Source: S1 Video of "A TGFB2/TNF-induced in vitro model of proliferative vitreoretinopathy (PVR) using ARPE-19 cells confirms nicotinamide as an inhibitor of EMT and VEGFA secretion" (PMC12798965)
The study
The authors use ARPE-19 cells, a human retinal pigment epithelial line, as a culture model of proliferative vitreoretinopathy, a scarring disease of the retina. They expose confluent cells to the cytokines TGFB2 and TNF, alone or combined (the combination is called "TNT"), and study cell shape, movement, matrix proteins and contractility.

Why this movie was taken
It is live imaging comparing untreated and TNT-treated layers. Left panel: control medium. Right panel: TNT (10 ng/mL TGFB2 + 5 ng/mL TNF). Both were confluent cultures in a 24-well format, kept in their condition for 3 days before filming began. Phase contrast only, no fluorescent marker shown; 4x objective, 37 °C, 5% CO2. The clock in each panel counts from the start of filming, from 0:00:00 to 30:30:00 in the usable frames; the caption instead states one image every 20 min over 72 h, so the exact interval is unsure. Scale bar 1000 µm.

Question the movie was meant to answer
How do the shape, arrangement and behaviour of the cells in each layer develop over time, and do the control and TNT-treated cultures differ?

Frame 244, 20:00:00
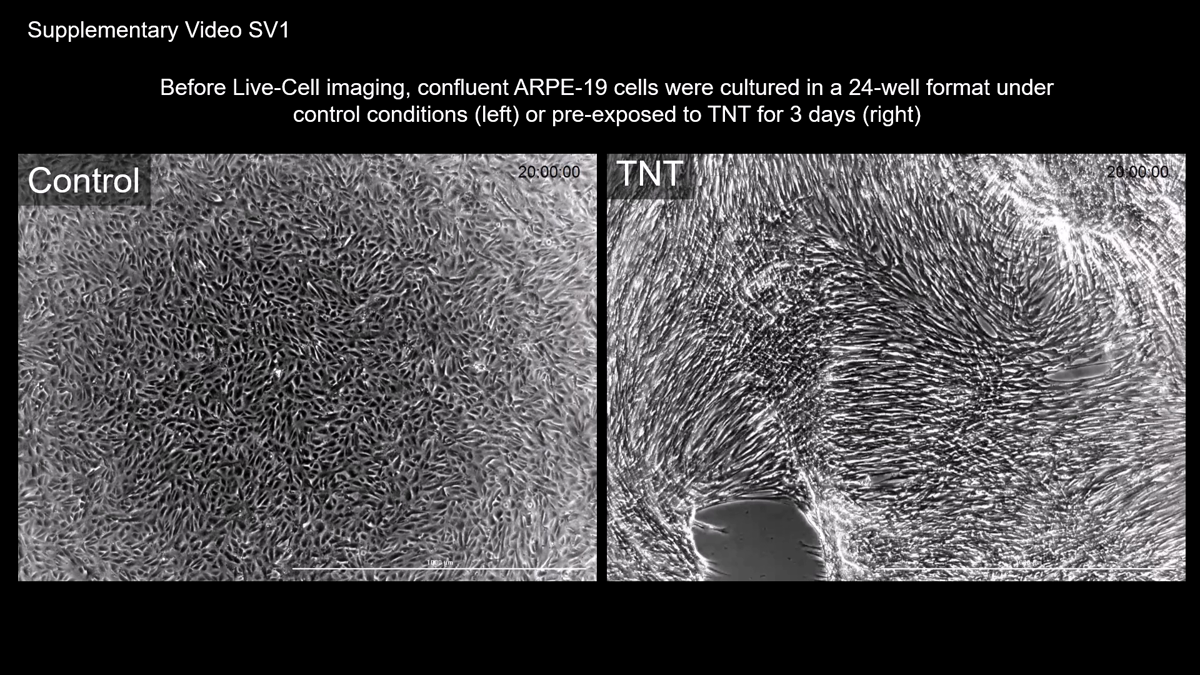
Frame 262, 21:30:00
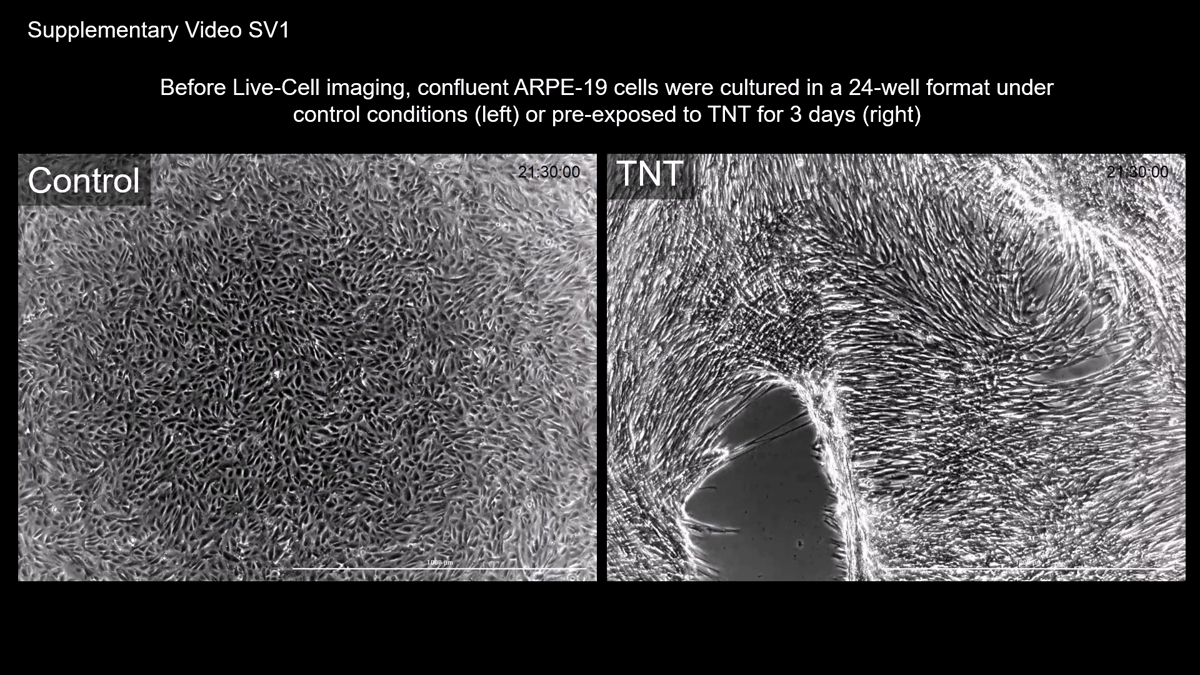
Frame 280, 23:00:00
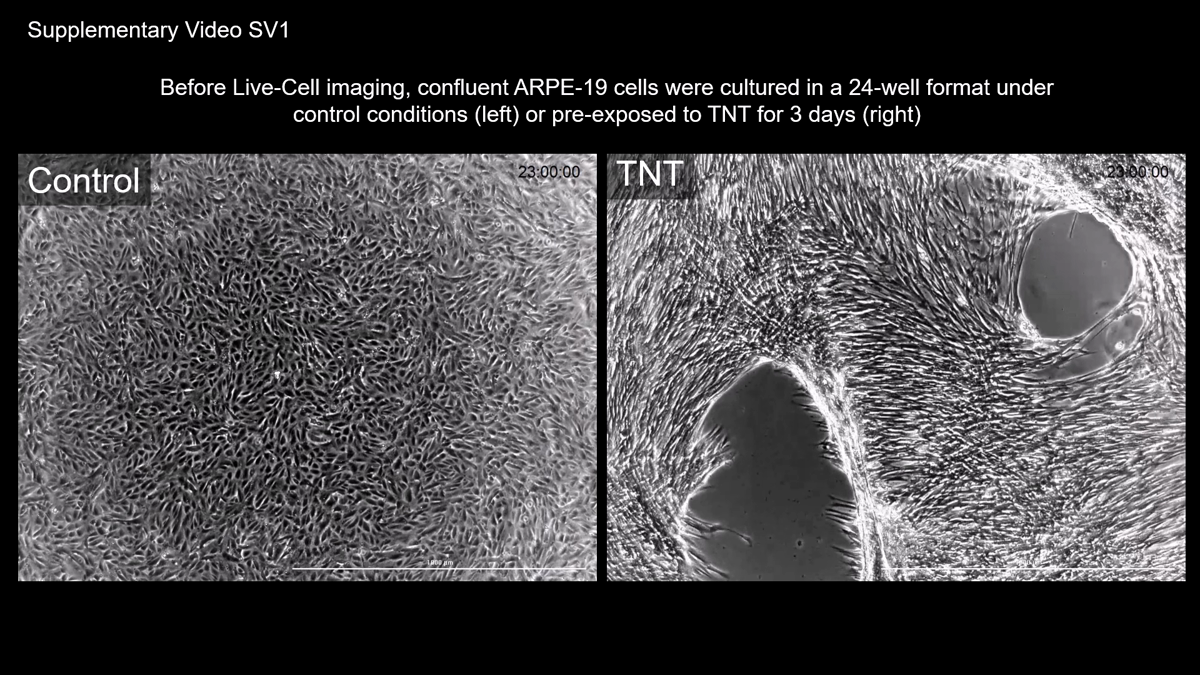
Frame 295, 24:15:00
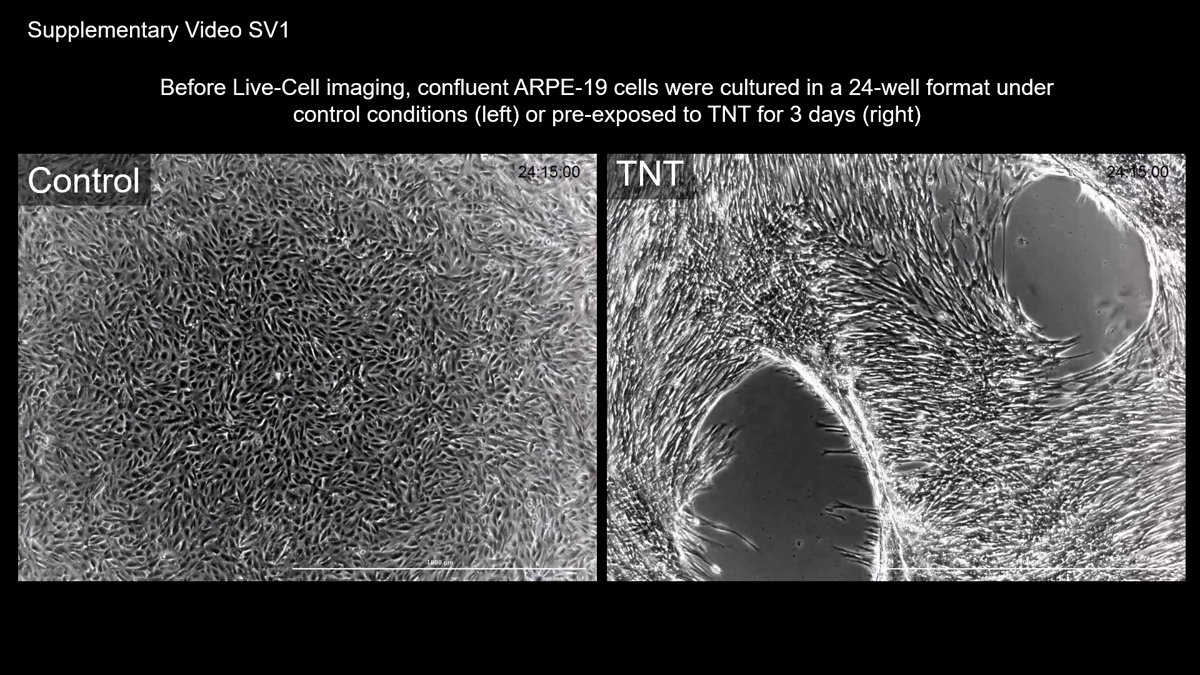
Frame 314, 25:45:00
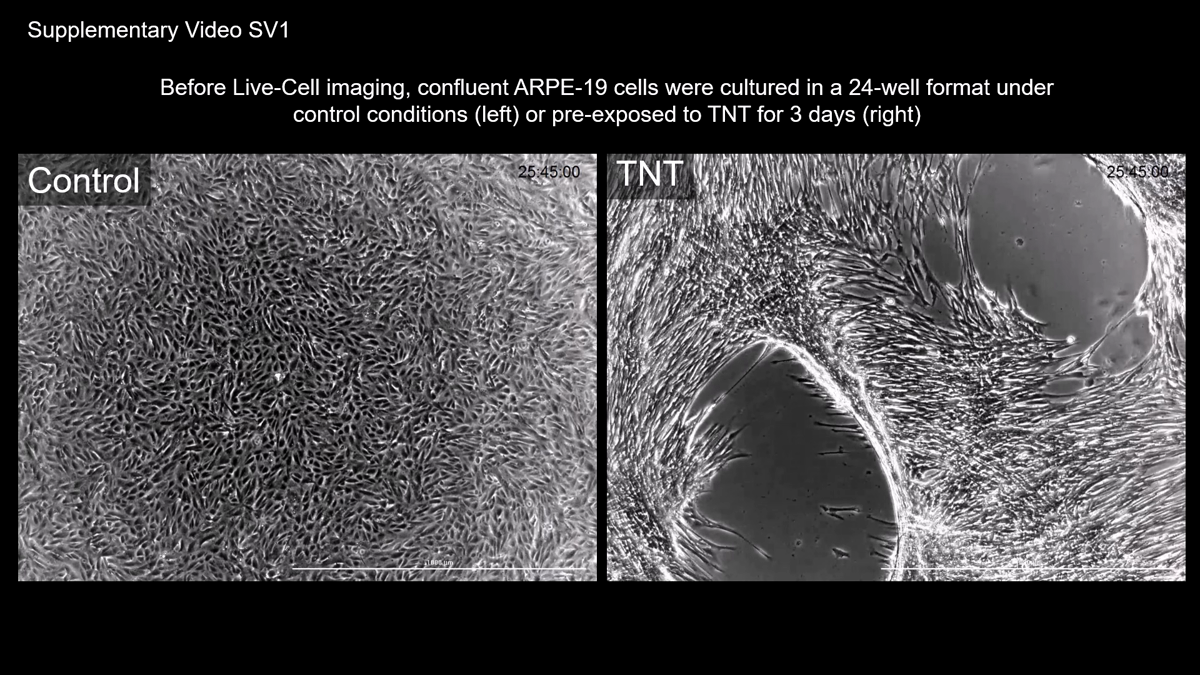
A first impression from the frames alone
Cells that closed gaps for hours do not re-enter the substrate exposed by tearing. Before about 8:00 the TNT cells cover several smooth patches within hours. After the tears open, I see no rim advancing into bare area by crawling. Stranded spindle cells hold their place and direction for up to about six hours with free space all around them. Earlier gap closure and later non-healing therefore look like two different states. The sheet may have stripped the adhesive matrix as it peeled, rim cells may be held back by tension, or the early patches may never have been bare. If confirmed, it would suggest that rupture converts a self-repairing layer into one that cannot repair. The interpretation is inference; matrix is not visible.

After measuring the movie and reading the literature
Some cells do crawl back into torn areas
After the scar-like cell sheet tears, cells along one attached stretch of its edge move back over the bare surface while the taut opposite edge only pulls away, so in this one well tearing did not abolish re-entry.

The tests that would settle the mechanism cannot be run here: no matrix stain, no reseeding, no scratch control, no force data, one well. And the strongest form of my first answer, that torn rims re-advance at or above the earlier closing speed, does not survive a like-for-like measure.

What is seen is mixed. Two of two early gaps close within about 6-7 h, with edge speeds of roughly 8-15 µm/h by row. After the tear, the right rim, a taut bright band, retracts in 12 of 12 strips by 138-265 µm. Three of three stragglers it left behind stay within a few pixels for 5 h. So far this agrees with the first reader.

The left rim does not. Spindle cells fan out from it over bare plastic. Between 20.5 and 28.5 h, 11 of 13 strips end ahead of where they started, 9 by at least 10 µm and 6 by 35-144 µm; two lose ground. Since a debris speck wanders up to about 14 µm, only the six larger gains are firm. The fastest three strips advance at 11-18 µm/h, within the early range, but the median, about 5 µm/h, is below it. One leader tip covers about 150 µm in 5.25 h before partly withdrawing, and a spike in the second tear lengthens about 130 µm in 3.25 h. These two were picked because they extend, so they prove possibility, not frequency. The lower-left sheet drifts backward in 6 of 8 sampled intervals while its tips move forward; the upper-left sheet drifts forward, so passive spreading may contribute there.

The claim that cells do not re-enter is therefore wrong for this rim, and a wholly non-permissive surface is unlikely. A partial slowing, by lost matrix or by tension, is still open. I infer that the holes grow mainly because contraction outruns migration; that cause is untested.

The paper reports detachment and rupture, and its reply to reviewers blames contractile aggregates that fold and lift the sheet. None of the figures opened, Figs 1-5, S3 and S4, plots a rim or exposed substrate. Contractile hole opening and tearing-off are known from smooth muscle sheets (PMC10008632). Three other movies cannot test it. What remains is a difference between two rims of one tear: ordinary wound-edge behaviour beside a retracting edge, of low interest without replicates.

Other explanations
(a) Adhesive matrix stripped, slowing or blocking entry. As a complete block, about 0.05: cells extend over the exposed area and stragglers stay attached. As a partial slowing, about 0.25: for, the lower median speed; untested, no staining. (b) Tension holds rim cells back: about 0.5 for the right rim; for, it is bright, smooth and retracts in 12 of 12 strips; untested, no force data. (c) Early patches were never bare: about 0.1; debris in the plane and cells moving in argue against; my intensity comparison did not settle it. (d) Passive forward relaxation: about 0.15; for, upper-left sheet flow of 0.04-0.66 px per image forward in 8 of 8 intervals; against, backward lower-left flow in 6 of 8 where the largest gains are. (e) Stragglers are damaged cells or drawn-out remnants: about 0.5, from their thin fixed form; no viability marker, and the largest changes outline, so it may be a living cell.

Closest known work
Nearest opened: PMC10008632 (passages). Same: contractility opens holes in a cell sheet, which retracts and tears off; modelled as fracture and active dewetting. Differs: smooth muscle, no cytokines; passages read did not cover cells re-entering the holes. What is left as new: only a description, in one ARPE-19 well, that one rim re-enters while the opposite rim retracts; not a new principle. Not opened: PMC5515442 (abstract; TNF + TGF-beta2 aggregates in ARPE-19), PMC13469578 (abstract; model of persistent holes), PMC9902120 (abstract; wound closure with TGF-beta2 in ARPE-19). Leader cells entering free space is ordinary wound-assay behaviour (established knowledge).

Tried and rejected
Perimeter-normalised early closure (about 3-5 µm/h) was replaced: the row-wise measure in a check gives 8-15 µm/h and is closer to the rim measure, though it counts a gap's narrow width and includes fast outlier rows (up to 54 µm/h). Phase correlation on bare substrate was meaningless. Automatic tip tracking flickers, so tips were read on gridded crops. Gap-to-later-substrate intensity comparison missed the gaps. Covered area after 28.5 h is unusable because the free rope sweeps through. Right-rim masks are contaminated by trailing cells after 26.5 h. Other movies cannot test tears.

